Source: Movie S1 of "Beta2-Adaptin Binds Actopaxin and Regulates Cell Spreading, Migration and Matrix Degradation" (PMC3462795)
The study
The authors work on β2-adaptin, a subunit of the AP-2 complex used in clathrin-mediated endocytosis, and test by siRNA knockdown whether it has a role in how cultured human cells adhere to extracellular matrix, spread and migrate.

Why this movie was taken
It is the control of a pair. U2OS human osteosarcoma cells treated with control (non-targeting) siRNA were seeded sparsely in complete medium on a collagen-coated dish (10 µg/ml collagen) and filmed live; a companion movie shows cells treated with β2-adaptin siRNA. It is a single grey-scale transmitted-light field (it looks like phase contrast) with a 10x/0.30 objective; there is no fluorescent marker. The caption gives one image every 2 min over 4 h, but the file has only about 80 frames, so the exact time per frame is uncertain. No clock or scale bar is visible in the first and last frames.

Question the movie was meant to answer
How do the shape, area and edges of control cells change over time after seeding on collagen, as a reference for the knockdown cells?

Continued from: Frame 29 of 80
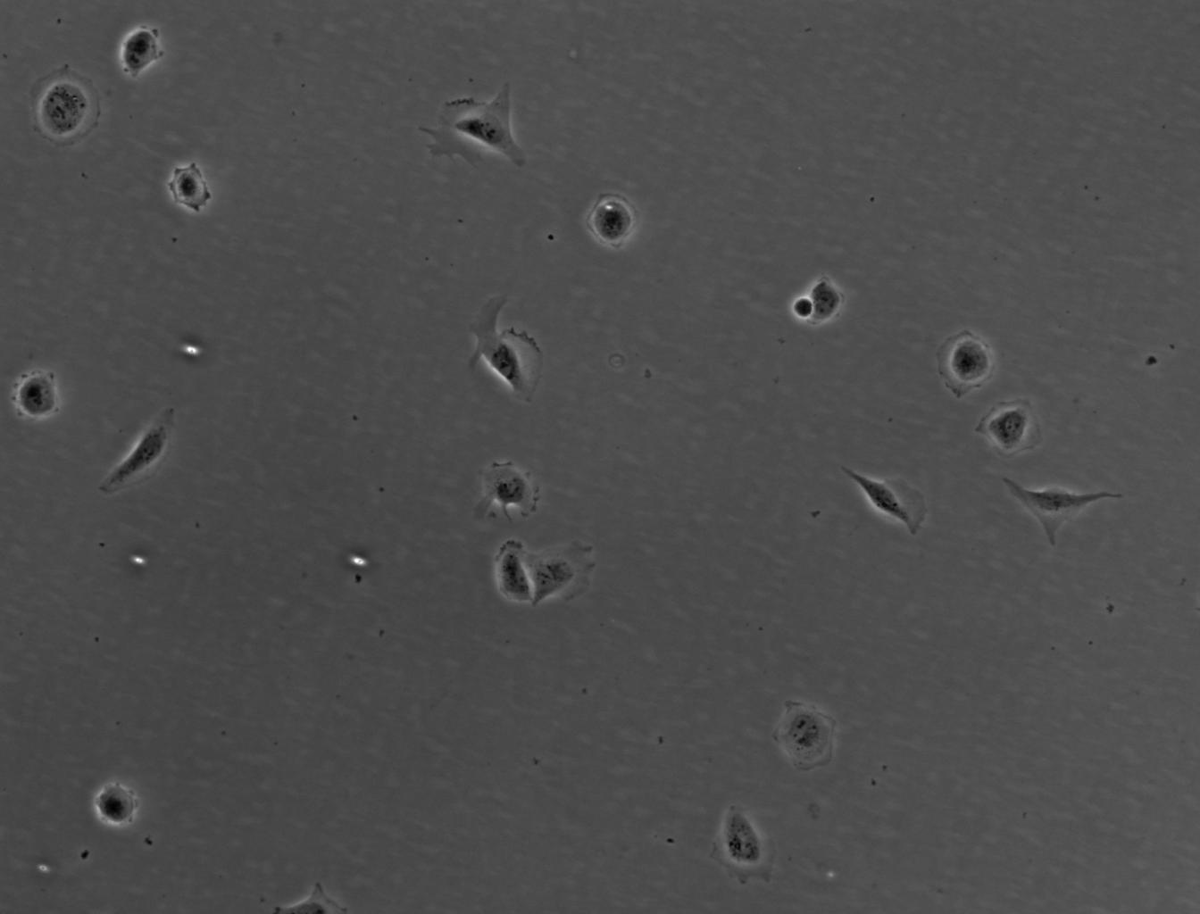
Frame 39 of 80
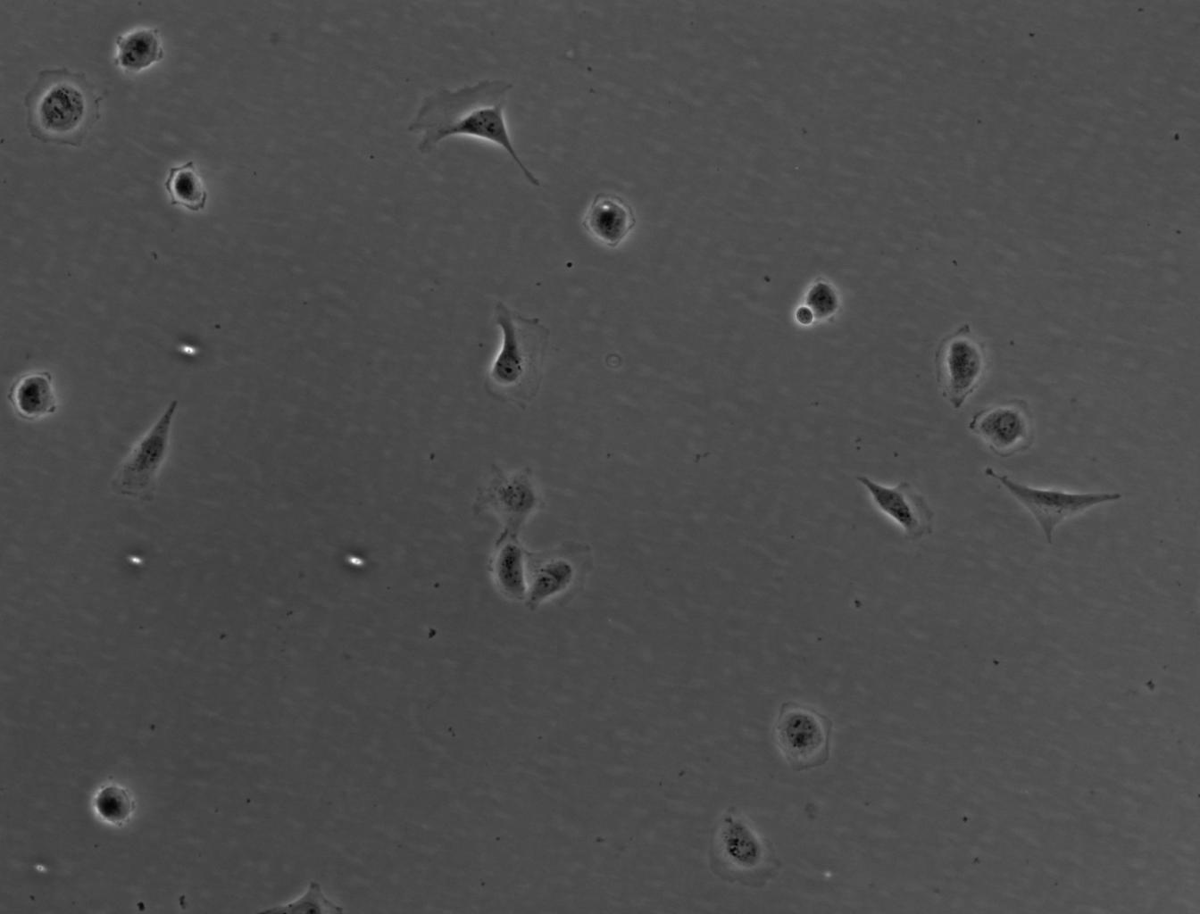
Polarity is holding longer in the earliest spreaders, with protrusion and contraction now on opposite sides. The upper-central cell enlarges its upper-left sheet into a broad fan, hollows its lower margin and draws its lower-right point into a thin tail. The tail tip moves outward while the body hardly travels, so the tail is actively extending rather than merely being left behind. The central cell withdraws its left spur early, then turns its ruffled right fan into a smooth, wide lamella as its left edge curves inward, probably under actomyosin tension.

The cell above the touching pair reverses its retreat. The pair's left member first ruffles upward, then a narrow bridge joins the two, so my coupled front and rear there was temporary.

Later cells follow: the uppermost in the right-hand cluster stretches into a two-pointed oval, and the nearby spindle shortens its rear while its front advances slightly.

The skirtless cell stays beside its neighbour, slightly shifted and paler, as loose specks drift past. This favours sticking, but it is still not spreading.

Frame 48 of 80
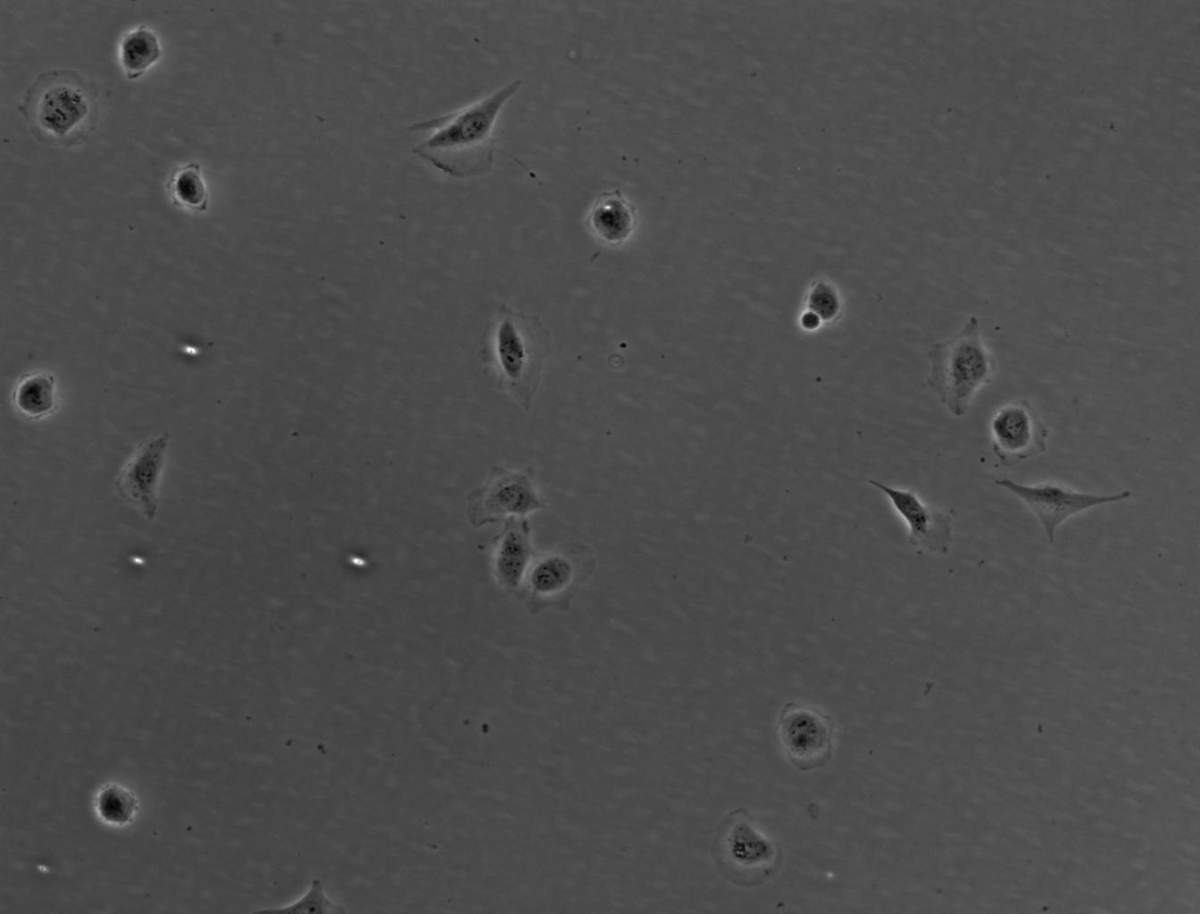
Both of the best-polarised cells redirect protrusion into edges they had been contracting, so the polarity I called longer-lasting was again temporary. The upper-central cell first thins its tail to a strand and draws its body away, leaving a dark-tipped fragment at the old anchor point. This looks like a retraction fibre at an adhesion that outlasted the tail. Its upper-left fan then collapses to a spike while a ruffled lamella opens from the hollow lower margin, so rear release may have freed tension or actin for a new front. The central cell fills its concave left flank more gradually, until lamella surrounds a centred, spindle-shaped body.

The spindle in the right-hand cluster keeps its direction: its broad front advances and its tail follows, which is modest but real migration. The cell above the pair spreads leftward and widens its contact with the left member.

The skirtless cell stays beside its neighbour, strengthening the case for sticking. It turns from pale to dark late on, possibly through a change in height or optical density, but does not spread.

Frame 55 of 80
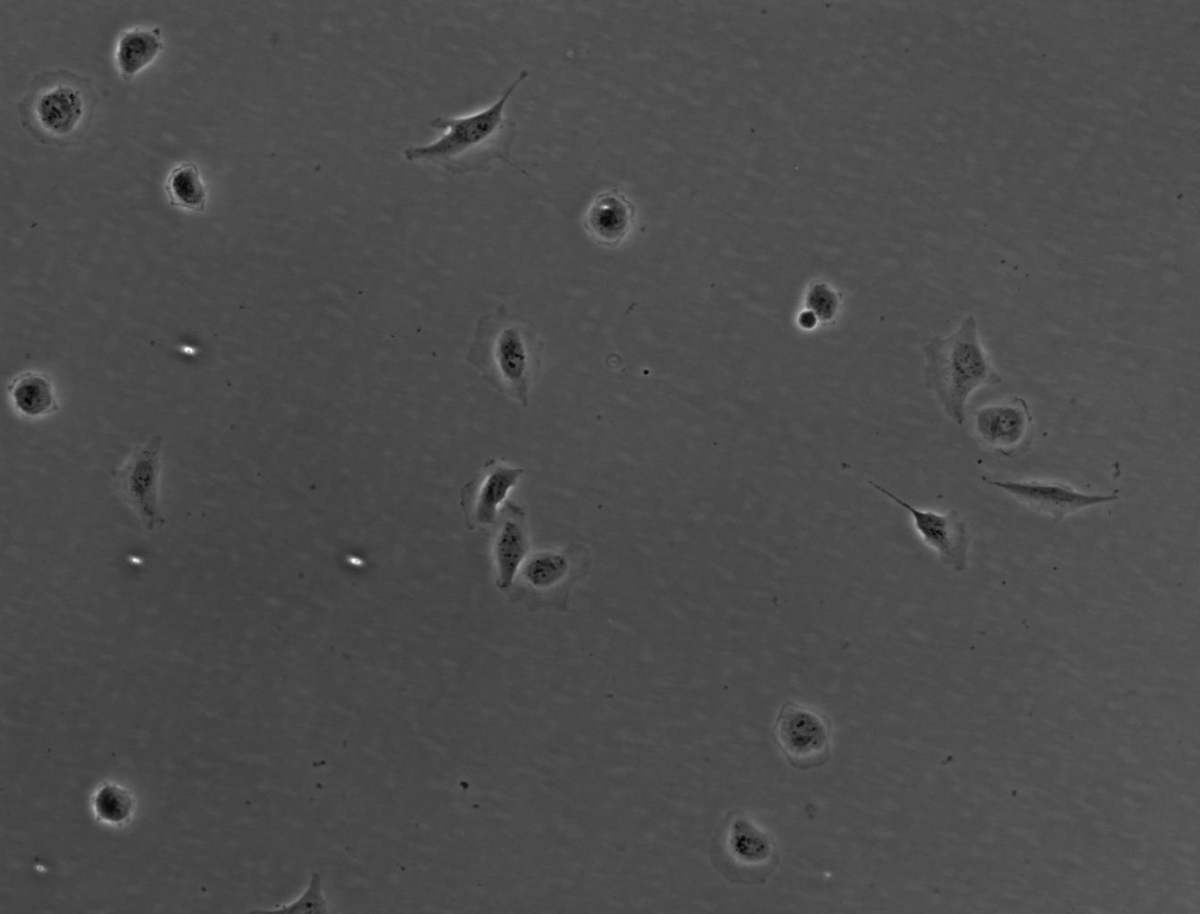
Contraction is now sharpening several partly spread cells while lamellae persist elsewhere on their margins. The cell above the pair breaks most sharply: its lower-right margin hollows, its broad contact with the left member shrinks to a narrow touch, and its body tightens into a crescent facing a left-hand lamella. Contact therefore did not hold it, and actomyosin probably pulled in the margin as adhesions there let go.

In the right-hand cluster, the spindle's body and front advance while its tail tip stays put and the tail thins. I said the tail follows, but over this interval the rear is still anchored. The rightmost cell gradually loses its lower point and becomes a two-ended spindle, so one of the star's three anchors probably released. The compact cell above it, a flat polygon earlier, stays contracted and haloed with ruffles moving around its rim, then loses much of its halo and flattens again beside its neighbour. This is re-flattening rather than first spreading.

The upper-central cell retracts its upper-left spike and extends a thicker process below it. The skirtless cell remains beside its neighbour, dark and unspread.

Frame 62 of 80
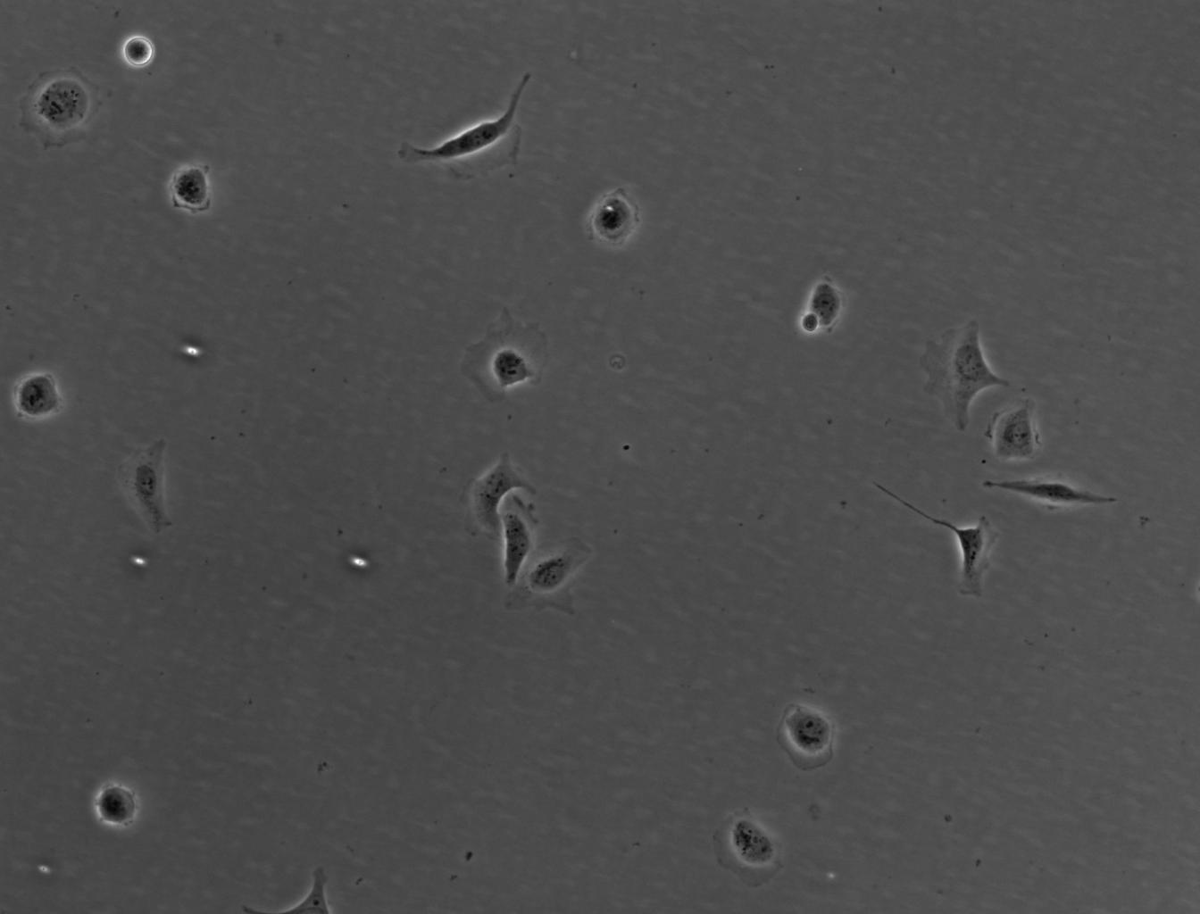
One cell now reverses its spreading altogether: the topmost on the left, which was slow to flatten, draws in its pointed margin, becomes a smooth bright oval, then a small refractile sphere at the same spot, losing roughly 40% of its outlined area. Staying put suggests some remaining attachment. Mitotic rounding is possible, but no chromosomes or division are visible, so adhesion loss or early death fits too.

Elsewhere contraction is followed by renewed protrusion. The compact cell in the right-hand cluster narrows abruptly into a haloed oval, then re-flattens into a ruffled polygon, so it keeps cycling between contracted and flat. The spindle's tail stays anchored and thins while its body moves on and its front swings downward, so the cell is steering without releasing its rear. The central cell withdraws its lower point but keeps a broad lamella. The upper-central cell smooths its upper edge into a taut arc, with lamella confined below.

The cell above the pair stretches back down beside the left member, renewing broad contact. The skirtless cell stays beside its neighbour, unspread.

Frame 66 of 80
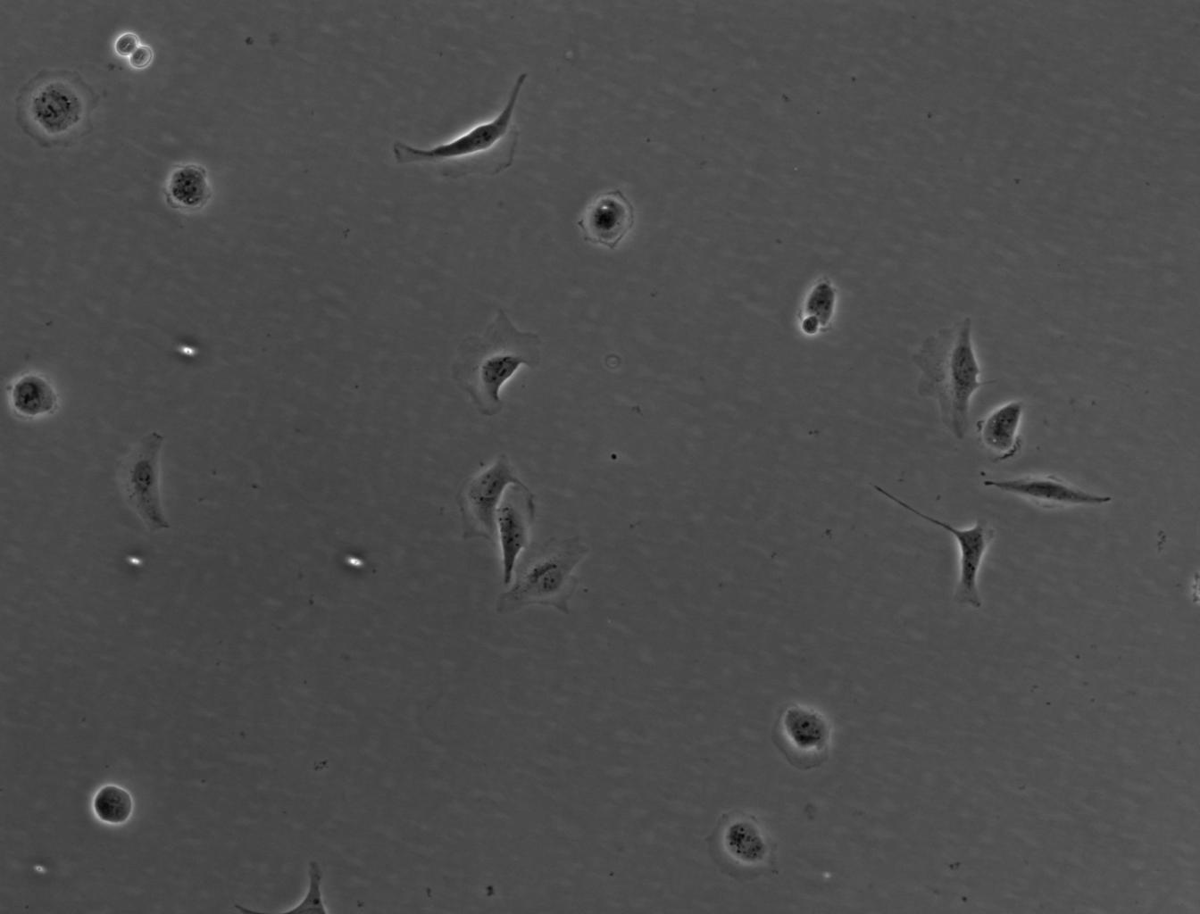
The topmost cell on the left is dividing, so its earlier rounding was mitotic. It stays a single refractile sphere until the last step, though a narrow bar appears in its interior just beforehand, then becomes two touching spheres of similar size at the same site. Each new sphere carries a thin bar lying across the line that joins them, as expected of two separated sets of condensed chromosomes, although no DNA marker confirms this. The equal split fits cytokinesis by an actomyosin ring. In other cells, U2OS included, the integrin activator kindlin falls at mitosis; in HeLa cells its loss drives the adhesion disassembly that allows rounding [PMC9106588]. This loss of spread area therefore reflects the cell cycle rather than failed adhesion. The lower-left cell loses its rim projections and becomes a smooth sphere; it may be entering mitosis or simply losing its weak hold.

Elsewhere, contraction reshapes margins. The central cell progressively hollows its lower-right edge and bends its body into a crescent, keeping lamella opposite. The broad cell topping the right-hand cluster draws in its right point, leaving a thin strand, probably a retraction fibre. Below it, the compact cell narrows again, with ruffles crowding its lower rim. The long-tailed spindle advances its front slightly downward while its tail tip still holds.

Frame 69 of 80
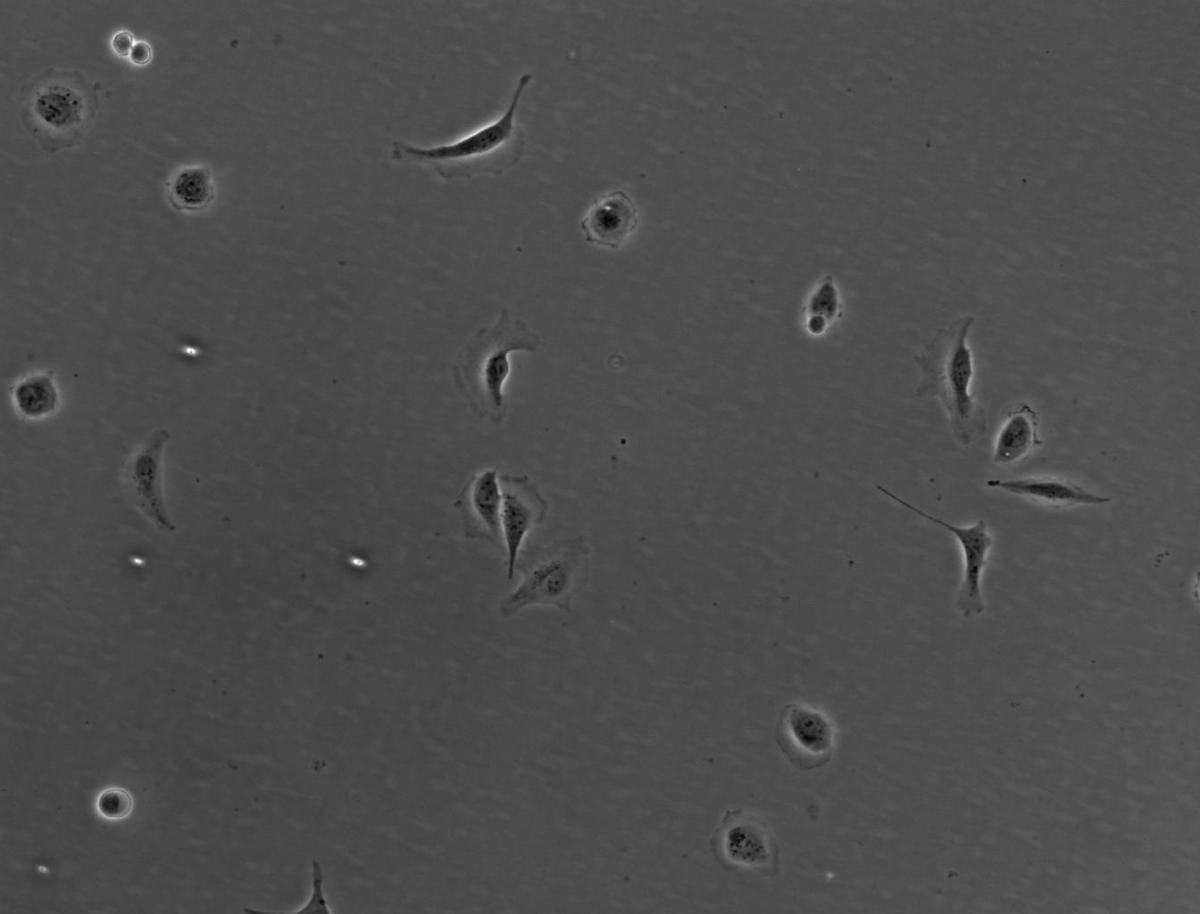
The cell above the pair and the pair's left member are remodelling their shared border. The upper cell withdraws the corner that hooked over its neighbour and tightens into a narrow, dark body, while the left member opens a ruffle-edged lamella on the side away from it. Actomyosin probably retracts one margin while Rac-driven actin assembly builds the other. Contact might bias this, but it could be coincidence.

In the right-hand cluster, the compact cell briefly rounds, then becomes oval again as its ruffles move from the lower rim around to the upper right. Protrusion is therefore relocating along its cortex without setting a lasting front. The central cell deepens its hollow, and its body narrows into a bent spindle behind a smooth lamella. The long-tailed spindle edges downward, its tail still anchored.

The lower-left sphere shrinks in outline by about a quarter, gains a brighter rim and shows a straight-edged dark band across its middle. The band resembles a metaphase plate, which favours mitosis over detachment, though division is not yet visible. The new daughters stay touching and round, with no respreading yet.

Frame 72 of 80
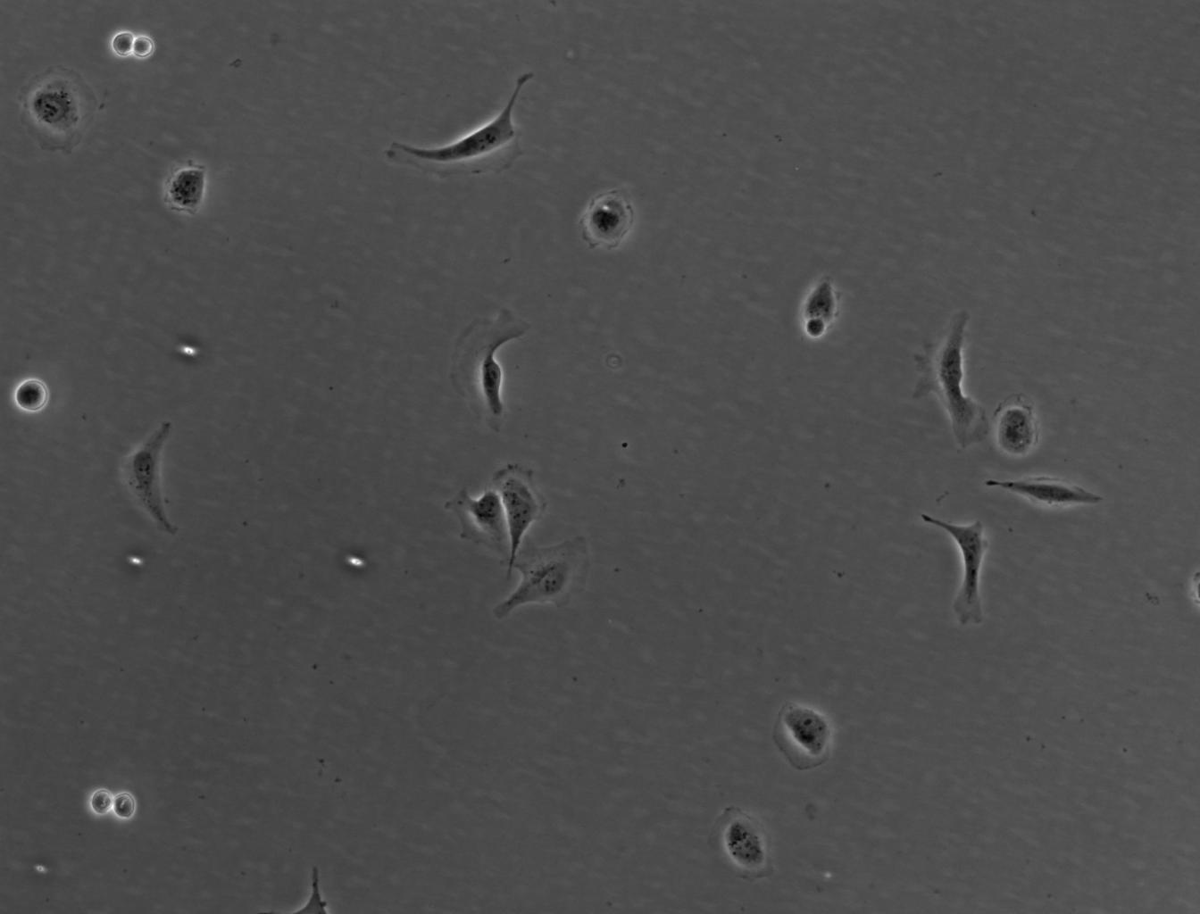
The lower-left sphere divides, confirming that its rounding was mitotic, as its plate-like band suggested. It stays single at first, then pinches into two equal, joined lobes within one frame step, and the lobes separate into rounder, touching daughters, as expected from actomyosin ring constriction. Each daughter shows a narrow, curved bar, probably its set of condensed chromosomes. The far-left cell now follows the earlier rounding sequence: it loses its rim projections, becomes a smooth oval, then a small refractile sphere at the same site. It is probably entering mitosis too, though division is not yet visible.

The long-tailed spindle finally releases its rear. The tail shortens and thickens over successive frames while the front edges downward, so adhesions at the tip probably failed under stored tension and rear retraction now catches up.

The cell above the pair pulls its upper end down and protrudes leftward, while the left member's lamella pushes upward beside it. In the right-hand cluster, the broad cell extends its lower end toward the compact cell, which rounds its outline within a ruffled margin.

